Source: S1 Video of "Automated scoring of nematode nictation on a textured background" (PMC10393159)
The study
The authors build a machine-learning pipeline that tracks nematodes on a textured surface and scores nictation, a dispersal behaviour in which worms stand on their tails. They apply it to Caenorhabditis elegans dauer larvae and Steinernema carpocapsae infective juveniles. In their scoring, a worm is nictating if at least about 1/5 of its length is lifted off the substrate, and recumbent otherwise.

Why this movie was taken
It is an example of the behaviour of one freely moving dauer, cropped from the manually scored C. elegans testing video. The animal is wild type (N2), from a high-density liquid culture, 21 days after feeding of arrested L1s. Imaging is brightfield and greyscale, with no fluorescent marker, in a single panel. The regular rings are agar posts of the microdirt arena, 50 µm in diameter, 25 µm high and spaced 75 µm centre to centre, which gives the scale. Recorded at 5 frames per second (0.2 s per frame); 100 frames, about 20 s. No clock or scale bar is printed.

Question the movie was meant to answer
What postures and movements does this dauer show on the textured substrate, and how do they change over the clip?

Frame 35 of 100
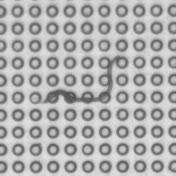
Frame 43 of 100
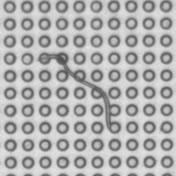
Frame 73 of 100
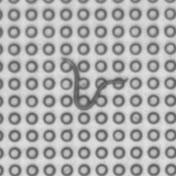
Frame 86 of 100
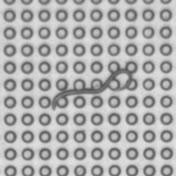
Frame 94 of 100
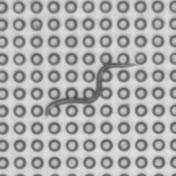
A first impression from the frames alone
Two kinds of lying posture: across post tops early, down in the gaps later. Frames: at frames 35-43 the body runs over posts, cutting diagonally across several at frame 40, with their rings visible through it. At frame 73 the rear runs in a gap and bends around a post while the head end still lies across two posts. By frames 88-100 nearly the whole body runs in gaps and around post flanks. Inference: the worm may descend from the tops into the lattice, tail first during the reversal, and this change of level rather than the lowering at frame 40 could commit it to travel. A binary nictating/recumbent score would merge these states. Height is not measured directly.

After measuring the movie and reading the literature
Worm crosses post tops, then crawls in gaps
In one 20-second clip of one dispersal-stage roundworm, the body overlaps the tops of tiny posts early and threads the gaps when it crawls at the end, but the change comes in two steps with a return between them, and the early postures are partly raised rather than lying.

This is one dauer in one clip, with no control movie and no measure of height. Whether lying on tops or in gaps changes the return to nictation cannot be tested here.

The first reader saw the worm across post tops early and in gaps later, and suggested one descent, tail first, that commits it to travel.

The end states do differ. I fitted the post lattice in each frame, followed individual posts, and measured how much of the body lay within 20 um of a post centre. In frames 35-44 this was 27%, against about 22% for random placement, so the worm ignores the posts rather than choosing their tops. In frames 88-100 it was 4%, and 13 of 13 frames fell below the random band. A body down among solid posts must do this. The difference survives changes in segmentation.

The path between is not one step. The first entry is head first: in frames 45-54 the head half covers no post, though the rear keeps one post partly covered. The worm then backs out instead of travelling on. By 62-69 four posts are covered. The second entry is tail first, with the head half still over two to four posts at 66-74. So 'tail first' fits one of two entries, and 'commits to travel' fits one of two.

'Lying' is doubtful early on. The authors label frames 1-39 nictation and 45-63 elevation and waving of the tail, before turning and normal crawling. Much early overlap is therefore probably raised body seen from above. Movement agrees: about a fifth of the body lands off its previous track per frame in 1-44, against 3-4% after 69. In 51-64 only the tail half sweeps.

One stretch does look like travel over tops. The tail half came down across three posts at 62-63, and the head half then passed over the same posts. At 70-73, 97-100% of its post-top pixels lay within 15 um of that line, against 0-6% for the tail's positions at 58 and 60. Retracing is thus seen, once. Contact with the tops is inferred, because a lifted body could slide the same way. Darkness and width of the body do not settle it.

Crawling worms following their own track, and worms guided by agar posts, are known. The paper's stills already show dauers over posts and between them. Its score is binary, with more than 1/5 lifted as the criterion. What remains is a modest detail of one tail-wagging bout.

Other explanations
1. The first reader's version: one descent from lying on tops, tail first, committing the worm to travel. About 10%. For: the end states differ (13 of 13 late frames below chance), and the second entry is tail first. Against: the head-first entry at 44-54 was followed by reversal, and four posts were covered again at 62-69; frames up to 39 are scored nictation by the authors. 1 of 2 entries was tail first, and 1 of 2 was followed by travel.

2. A true rest on tops at 40-43 as well as at 62-74, a separate recumbent state. About 15%; it shares the 62-74 reading with the best explanation. For: four posts covered with little head-half sweep in 40-43. Against: lift cannot be excluded and the authors call this a transition.

3. Segmentation or ring-contrast artefact. Under 5%. Against: stable over settings, visible by eye, and the same measure gives low values in 88-100. A possible residue mark on one post affects 69-77 only.

4. Chance placement. Not excluded for 35-44 or 61-74 (0 of 24 frames below the band, 1 above). Excluded for 88-100 (13 of 13 below).

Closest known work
Nearest: PMC10393159 (opened, the source), same clip, with the behavioural sequence and tail wagging in its legend; it does not describe level relative to posts in the passages read.

PMC2430527 (opened): C. elegans weaving through square agar post arrays; on plates each segment follows the one in front. Same: post-guided low-slip travel and path following. Differs: non-dauer worms about 0.9 mm long swimming in buffer among 300 um posts; no tops.

PMC9881375 (opened): same type of chip, dauers alternating nictation and crawling; two-state timing, no levels in the passages read.

PMC5561207 and PMC10899629 (opened): microdirt nictation ratios; no post-top or gap state in the passages read.

The original microdirt paper (Nat Neurosci 2012) was not read.

Left as new: the count of posts covered through one tail-wagging bout, and the retracing of the tail's line across three post tops, seen once.

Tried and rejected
Preference for post tops at 35-44: rejected, 9 of 10 frames inside the random band. Single descent: rejected. A complete first entry: rejected, one post stays covered. Darkness and width as a height gauge: inconsistent at frames 1-10 and 78-87. Tops overlap against speed or slip after frame 45: weak (r = -0.28 and 0.13). Head/tail labels after frame 78: not used, because the body overlaps itself. Return to nictation from each posture: not testable, the legend names no later nictation in this clip.

